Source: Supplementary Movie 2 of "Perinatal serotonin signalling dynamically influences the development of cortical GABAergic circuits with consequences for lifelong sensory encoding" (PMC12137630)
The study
The authors image serotonin and neuronal activity in the whisker area of the somatosensory cortex (S1BF) of mouse pups, and test what genetic loss of the serotonin transporter or early antidepressant dosing does to cortical activity.

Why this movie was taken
It illustrates spontaneous cortical activity alongside behaviour in a head-fixed postnatal day 8 pup; genotype and treatment are not stated. Left: two-photon view through a cranial window of neurons expressing the calcium sensor GCaMP6s (virus injected at P0-1, hSyn promoter; brighter when calcium rises), about 150 µm deep in layer 2/3. The paper's GCaMP6s field is 643 × 643 µm. Right: infrared camera view of the pup. Both were recorded at about 30 frames/s; playback speed is not given and no clock or scale bar is visible. In the study, continuous forelimb movement is scored as wakefulness, no movement as quiet sleep and sharp twitches as active sleep; calcium events are classed by the share of cells taking part (20-80% low, over 80% high synchronicity).

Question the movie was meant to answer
What calcium activity occurs in this cortical field, how widespread is it, and how does it relate in time to the pup's movements?

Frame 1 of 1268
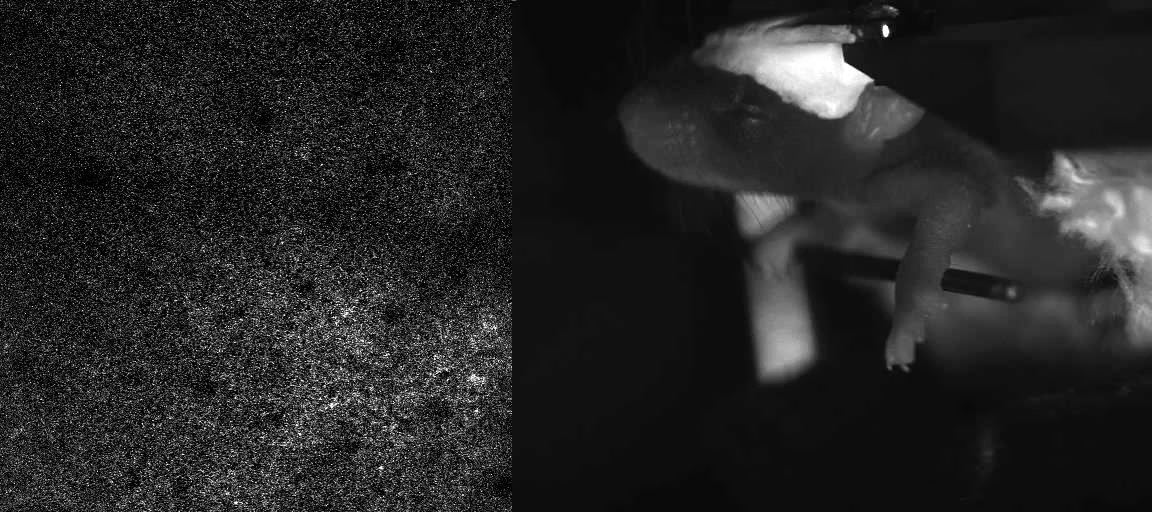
The layer 2/3 neurons filmed here lie in the barrel cortex of an eight-day-old pup, a circuit still being wired. When such a neuron fires, calcium enters through voltage-gated channels and binds GCaMP6s, which brightens within a few hundred milliseconds and fades over a second or so, so each flash reports a burst of spikes smeared in time. In other work on rodents of this age, activity comes in intermittent bouts that recruit many neighbours at once, driven by thalamic input, by sensory feedback from twitches and by local coupling. By the end of the second week, these bouts give way to decorrelated firing [PMC12364939]. Serotonin can modulate thalamic input and cortical excitability, which is why the study disturbs its transporter. Pairing the cortex with the pup's limbs and whiskers tests whether bouts follow movement, precede it or occur without it.

At this moment most of the network is near resting calcium: few cell bodies stand out from the noise. A hazy glow and a few brighter, soma-sized spots occupy one part of the field, perhaps from weak or fading activity, or simply from denser GCaMP6s expression. The pup's forelimb hangs down, but a single frame cannot separate quiet sleep from a pause between movements.

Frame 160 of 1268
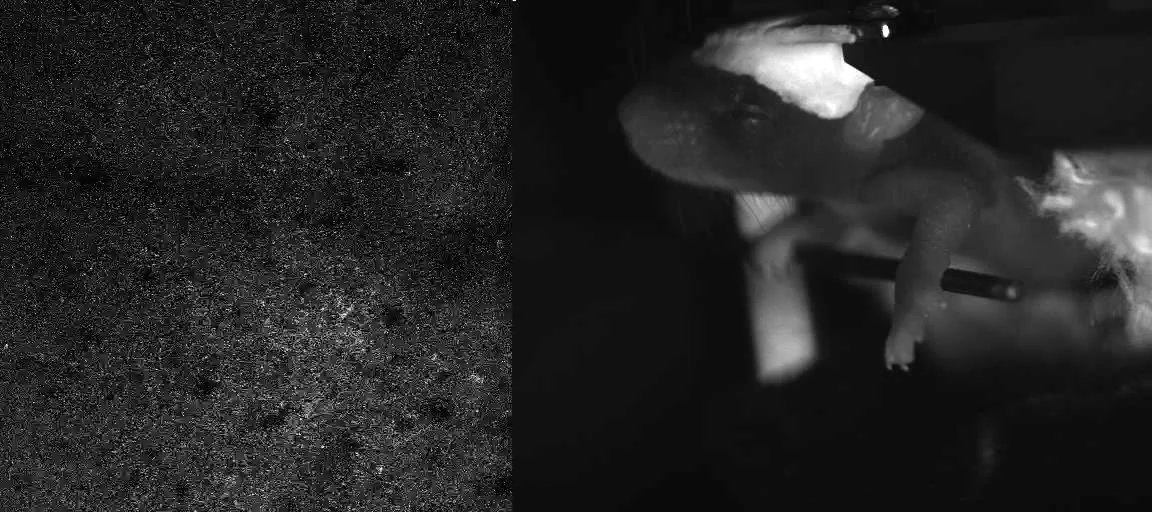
The layer 2/3 network starts no new event in this interval, but one group near the field edge is still clearing calcium from activity that began before the movie. Its GCaMP6s falls by about 30% over the first 120 frames, roughly four seconds if playback is near real time, then levels off, while the rest of the field stays flat. Several soma-sized spots in that group dim too, so part of the glow in frame 1 was a fading bout. The hazier tissue at mid-field does not change, so uneven viral expression better explains that part.

Such gaps are expected at this age: in other work, early activity is discontinuous, with pauses between bouts when neither sensory feedback nor thalamic drive pushes neurons to fire together. Sparse firing in single cells could still be hidden in the noise.

The forelimb keeps its pose, but a whisker below the snout flicks sharply near frame 121 and relaxes within about a second. The study scores sharp twitches as active sleep, so active sleep is at least possible. No group in this field brightens after the flick, so a whisker twitch does not always recruit these neurons.

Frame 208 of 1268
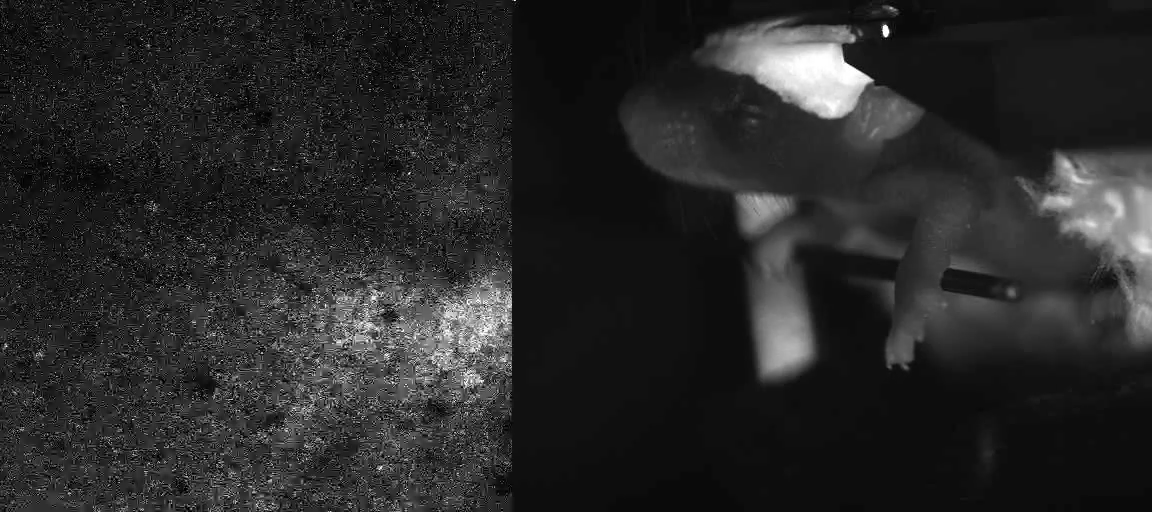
A local group of layer 2/3 neurons has started firing together, the first new calcium event of the movie, just as the pup's whiskers move. GCaMP6s starts to lift at frames 196 to 199 and reaches over three times its resting level in the core by frame 208, while most of the network stays near rest. If playback is near real time, this rise takes a fraction of a second, as expected for a spike burst read through GCaMP6s.

The glow is diffuse rather than confined to separate somata, so active dendrites and axons probably contribute. The patch spans roughly 250 µm, about the scale of one or two barrels, which suggests shared thalamic drive amplified by local connections, though no barrel map is visible.

Between frames 196 and 199 a whisker below the snout jumps to a new angle and then keeps jittering, the clearest whisker movement so far. The forelimb barely changes. Sensory feedback from this twitch through the thalamus is therefore a plausible trigger, as known from twitches in infant rats. The two start within about a tenth of a second, too close to order, and the view does not tell whether these whiskers map to the imaged hemisphere.

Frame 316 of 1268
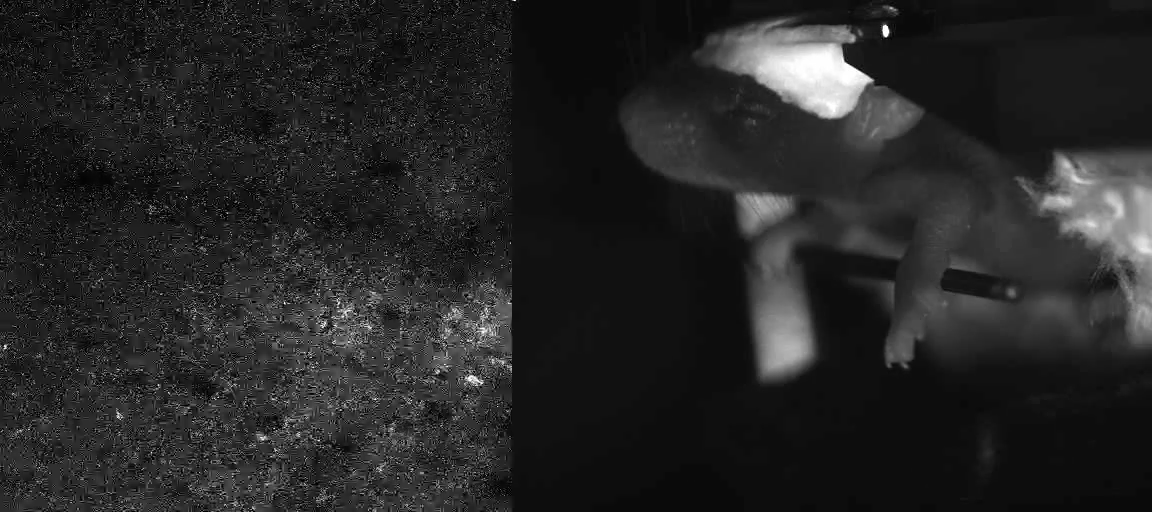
The local bout peaks and then decays without recruiting the rest of the layer 2/3 network. GCaMP6s is brightest at about frames 217 to 226, mostly in a compact core of roughly 160 by 115 µm at the field edge, with weaker signal in the adjoining tissue. It falls to half its peak rise by about frame 283, roughly two seconds if playback is near real time, and at frame 316 the core is still nearly twice its resting level. A fast rise and slow fall fit a volley followed by calcium extrusion and slow release from the sensor, though some neurons may have kept firing. Inhibition, synaptic depression or loss of thalamic drive could have ended the volley and kept it local; the movie cannot separate these.

A few soma-sized spots outlast the diffuse glow, notably one beside the core. These neurons may still be firing or handle calcium slowly.

The whisker below the snout keeps jittering through the peak and much of the decay, and the forelimb sinks very slightly. Repeated whisker input could therefore prolong the bout. With twitching whiskers and a nearly still limb, active sleep now fits better than quiet sleep.

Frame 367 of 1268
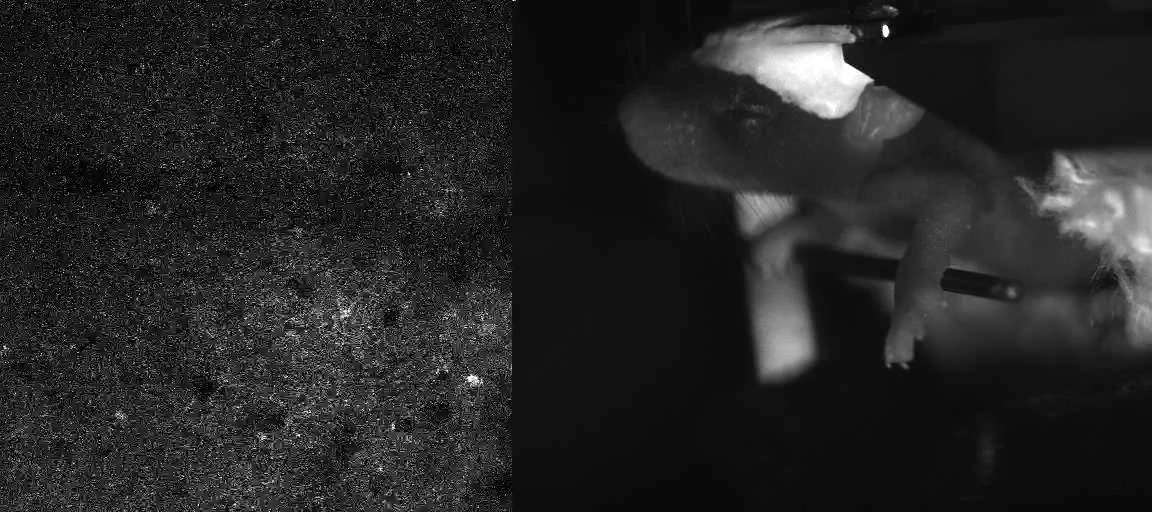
The layer 2/3 group is still returning to rest and starts no new bout. The core's GCaMP6s keeps thinning but remains about 45% above its pre-bout level by frame 364. If playback is near real time, this tail outlasts the peak by more than four seconds, longer than a single brief spike burst should leave. Weak continued firing or slow calcium clearance after a strong volley could probably explain it. The mid-field haze has returned to its flat level, supporting uneven expression as its source.

One soma beside the former core stays bright and steady while its neighbours fade. It was much dimmer before the bout, so high expression alone cannot explain it. The bout probably left this neuron with sustained calcium, from continued firing or very slow clearance; an overloaded or unhealthy cell is also possible.

The forelimb hangs motionless and the whisker jitter has died down, so the bout leads to neither waking movement nor a rebound in the network.

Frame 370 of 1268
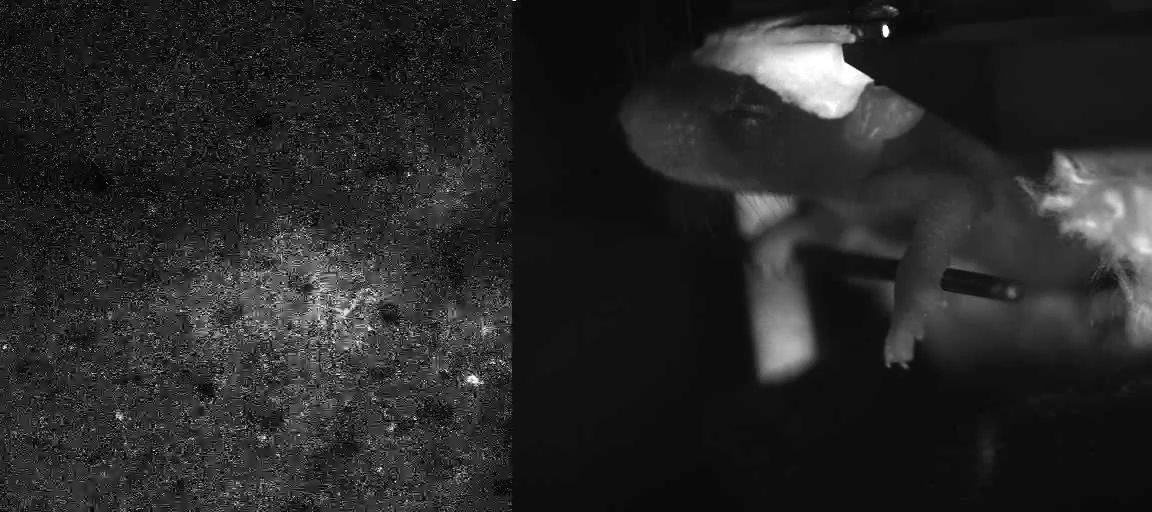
A second local group of layer 2/3 neurons appears to be starting a bout, about 170 frames after the first began, or just under six seconds if playback is near real time. GCaMP6s lifts within three frames across a patch roughly 250 µm wide in the middle of the field, while the former core at the field edge shows no new volley. The active site has therefore shifted, as would happen if thalamic input reached a neighbouring barrel domain, or if the earlier volley left its own neurons depressed; neither is tested here.

The glow fills the tissue around dark, round gaps, probably unlabelled somata or vessels, and a thin bright streak resembles a dendrite, so neuropil seems to carry much of the signal. The patch lies on the earlier haze, so dense expression there may exaggerate the response.

The forelimb has not visibly moved, but the whisker below the snout makes a small step between frames 367 and 370, after about ten steady samples. Whisker feedback could thus have triggered this bout too, although the step is small and coincides with the rise, so it could equally share a command with it.

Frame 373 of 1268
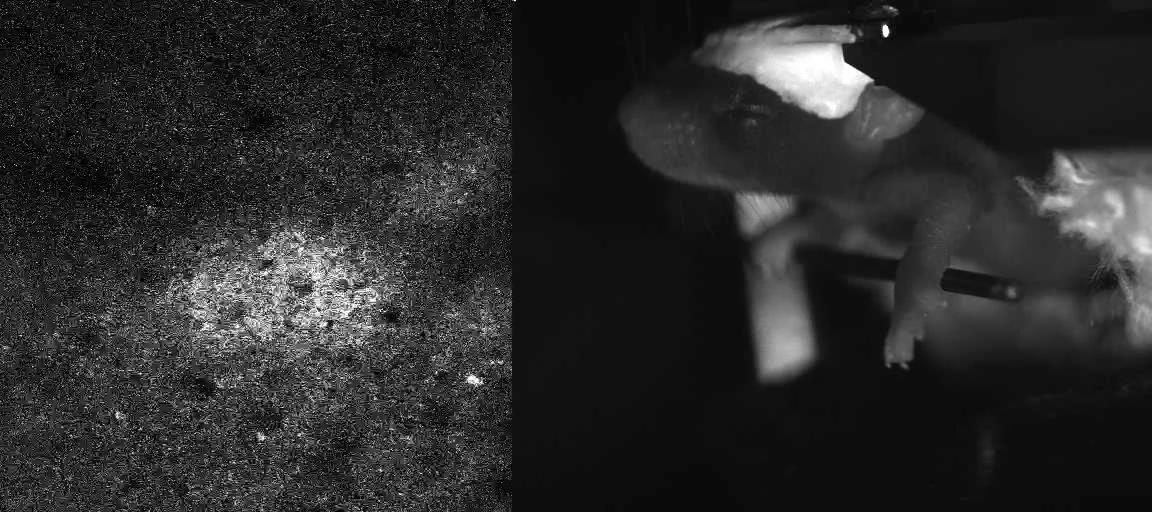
The second bout is now unmistakable: within about three frames, roughly a tenth of a second if playback is near real time, neurons and neuropil across the patch brighten together. GCaMP6s rises over the whole patch with no clear front travelling across it. Such near-simultaneous recruitment fits a shared input, probably a thalamic volley, better than slow spread from cell to cell, although fast local excitation could look the same.

The strongly active tissue forms an oval of roughly 260 by 130 µm. Weaker tissue on both flanks rises in the same frames, so the group is the core of a longer band instead of an isolated patch. Expression alone cannot set the oval's shape, because other hazy tissue stays near rest; a barrel-related column with weakly driven neighbours is plausible. Participating cells cannot be counted at this stage.

Dark gaps persist, and the streak I likened to a dendrite is hidden by the glow. The forelimb remains still as the volley builds, and the whisker holds its new angle.

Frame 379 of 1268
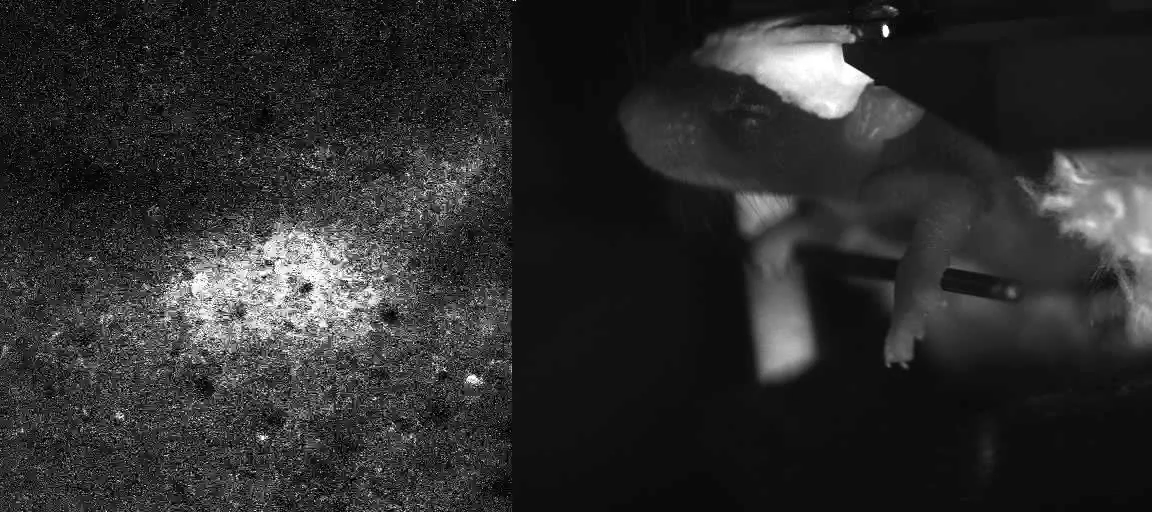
The second bout strengthens in place, in the oval and in a weaker band that continues from both its ends across the surrounding layer 2/3 network. GCaMP6s brightens markedly over the oval between frames 373 and 379 while its border shifts little, and the flanking tissue rises with it instead of later. The former core at the field edge gains little. GCaMP6s takes a few hundred milliseconds to peak, so if playback is near real time this climb could be sensor lag after one volley; further spikes within the group could also add to it.

A few soma-sized bright spots now emerge from the glow, so cell bodies probably join the neuropil signal. Some dark gaps fill in while at least two persist. The persistent ones are better candidates for vessels or unlabelled cells, although compression limits this distinction.

A strong core with weak flanks would arise if thalamic input focuses on one column and spills into its neighbours, while inhibition limits the spread. In neonatal rats, spindle bursts likewise synchronise neighbouring barrels [PMC5780442]. The forelimb remains still and the whisker holds its small displacement.

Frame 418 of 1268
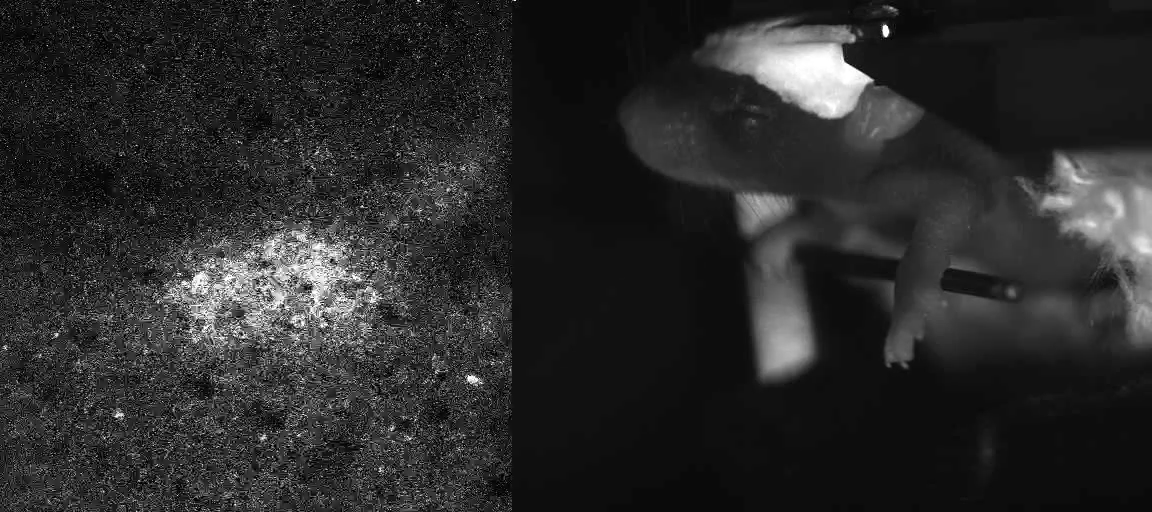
The second bout has passed its peak, and the layer 2/3 group is now slowly clearing calcium. GCaMP6s is strongest at about frames 382 to 391, then declines across the whole oval, yet at frame 418 about three quarters of the rise remains. If playback is near real time, the rise took under half a second and the fade has lasted about one second so far, roughly what the sensor would give after one strong volley. Sustained firing is therefore not required.

As the diffuse neuropil glow thins, several soma-sized rings become easier to see, probably neurons with GCaMP6s in the cytoplasm but not the nucleus. This strengthens the case that cell bodies took part.

The oval dims in place and its border does not advance. At the peak the flanking band nearly doubled its own resting signal, so its recruitment was real although much weaker in absolute brightness, and roughly two fifths of the field rose by at least a fifth. The band is already fading faster than the oval, as expected if its neurons fired less. The forelimb remains still through peak and early decay.

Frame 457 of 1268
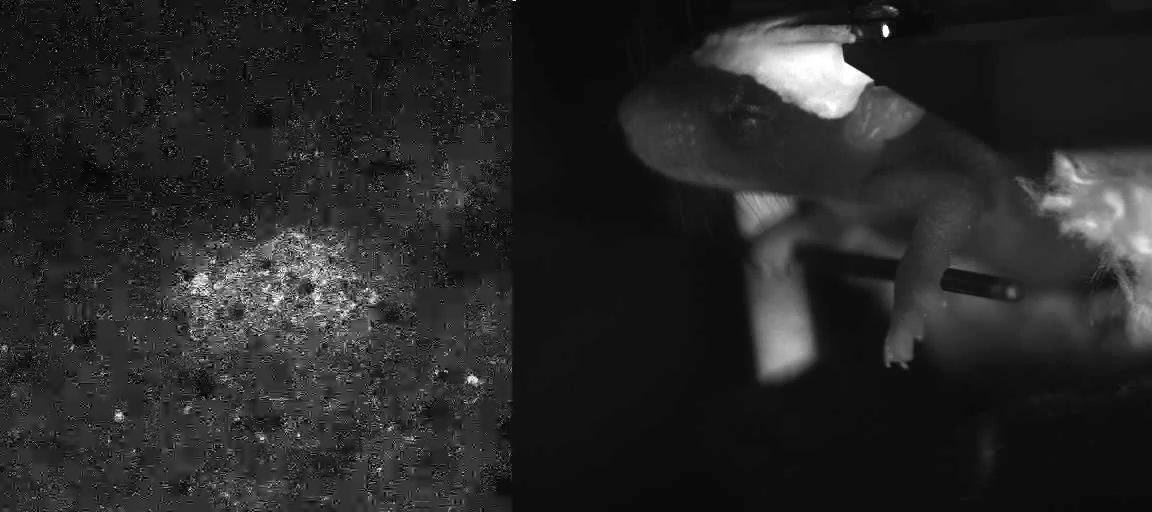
The second bout keeps winding down in place, with the active layer 2/3 group returning toward resting calcium while its neighbours start no new volley. GCaMP6s falls gradually across the whole oval, with no clear rebound, yet about two fifths of the rise remains at frame 457. If playback is near real time, that is over two seconds after the peak, so I would soften my earlier view that one brief volley is enough: a longer spike train, weak continued firing or slow calcium clearance probably contributes. The first bout also had a slow tail, so this may be a general feature of these cells and this sensor.

One soma-sized spot at an end of the oval outlasts much of the surrounding neuropil signal, from prolonged firing or high expression. The weaker flanking band has almost faded, consistent with recruitment that was weaker or ended sooner. The forelimb stays still and the whisker drifts slowly back without a clear new twitch, so nothing visible in the pup's behaviour sustains this tail.

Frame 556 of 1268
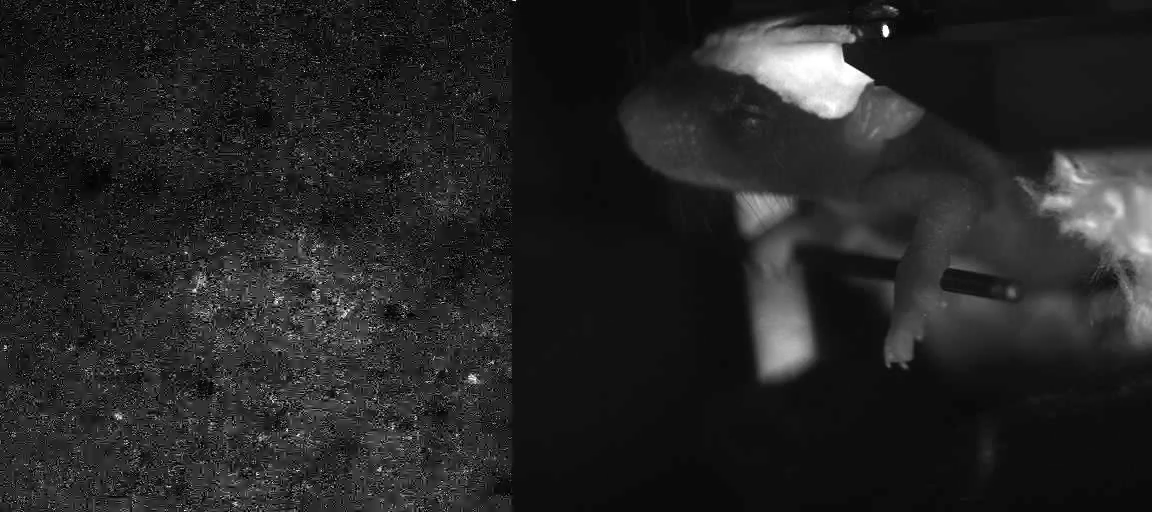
The second bout has nearly run its course, and the layer 2/3 network settles toward another pause. GCaMP6s loses most of its remaining excess in the oval by about frame 507, then thins more slowly, leaving a faint patch at frame 556. If playback is near real time, that is over five seconds after the peak, repeating the long tail of the first bout at a different site. Slow calcium clearance or sparse continued firing could both produce it, and dense expression probably adds to what remains.

Two soma-sized spots, at opposite ends of the oval, outlast the neuropil glow, but noise prevents telling lingering activity from high expression. The central dark gap persists as the glow fades, so it is probably a vessel or unlabelled cell.

No new bout has appeared, although more time has now passed since the second onset than separated the first two, so a regular five- to six-second rhythm looks unlikely. The whisker below the snout moves again near frame 490 and settles within half a second, yet no group in this field responds. A whisker twitch is therefore not sufficient here; it may drive a column outside the view, or these neurons may still be depressed. The forelimb remains still.

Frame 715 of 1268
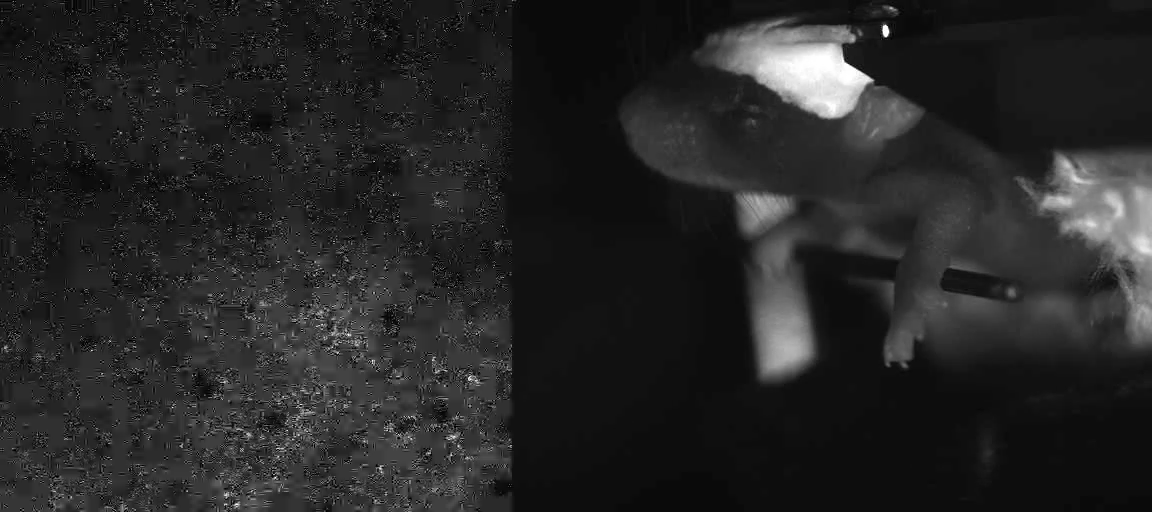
The second bout's group finishes returning to rest, while layer 2/3 neuropil along another edge of the field begins to brighten slowly. The oval's GCaMP6s excess thins until it merges with the broader haze, whose persistence again points to uneven expression. Along that other edge, signal creeps up from about frame 640 and is roughly 12% above rest by frame 715. So slow a rise resembles gradually increasing firing, or activity centred just outside the view, better than a single volley. If playback is near real time, over eleven seconds separate this moment from the second onset, so strong bouts look irregular.

The two spots at opposite ends of the oval now seem to part ways. One fades into the background by about frame 635, consistent with slow calcium clearance or lingering firing, while a short bright streak near the other end remains visible much longer, more likely a strongly labelled cell or process. Other small spots flicker within the noise, so sparse single-cell firing cannot be judged.

The forelimb keeps its pose. The whisker shifts very slightly near frame 622, before the edge starts to rise, but so weakly that I would not link the two.

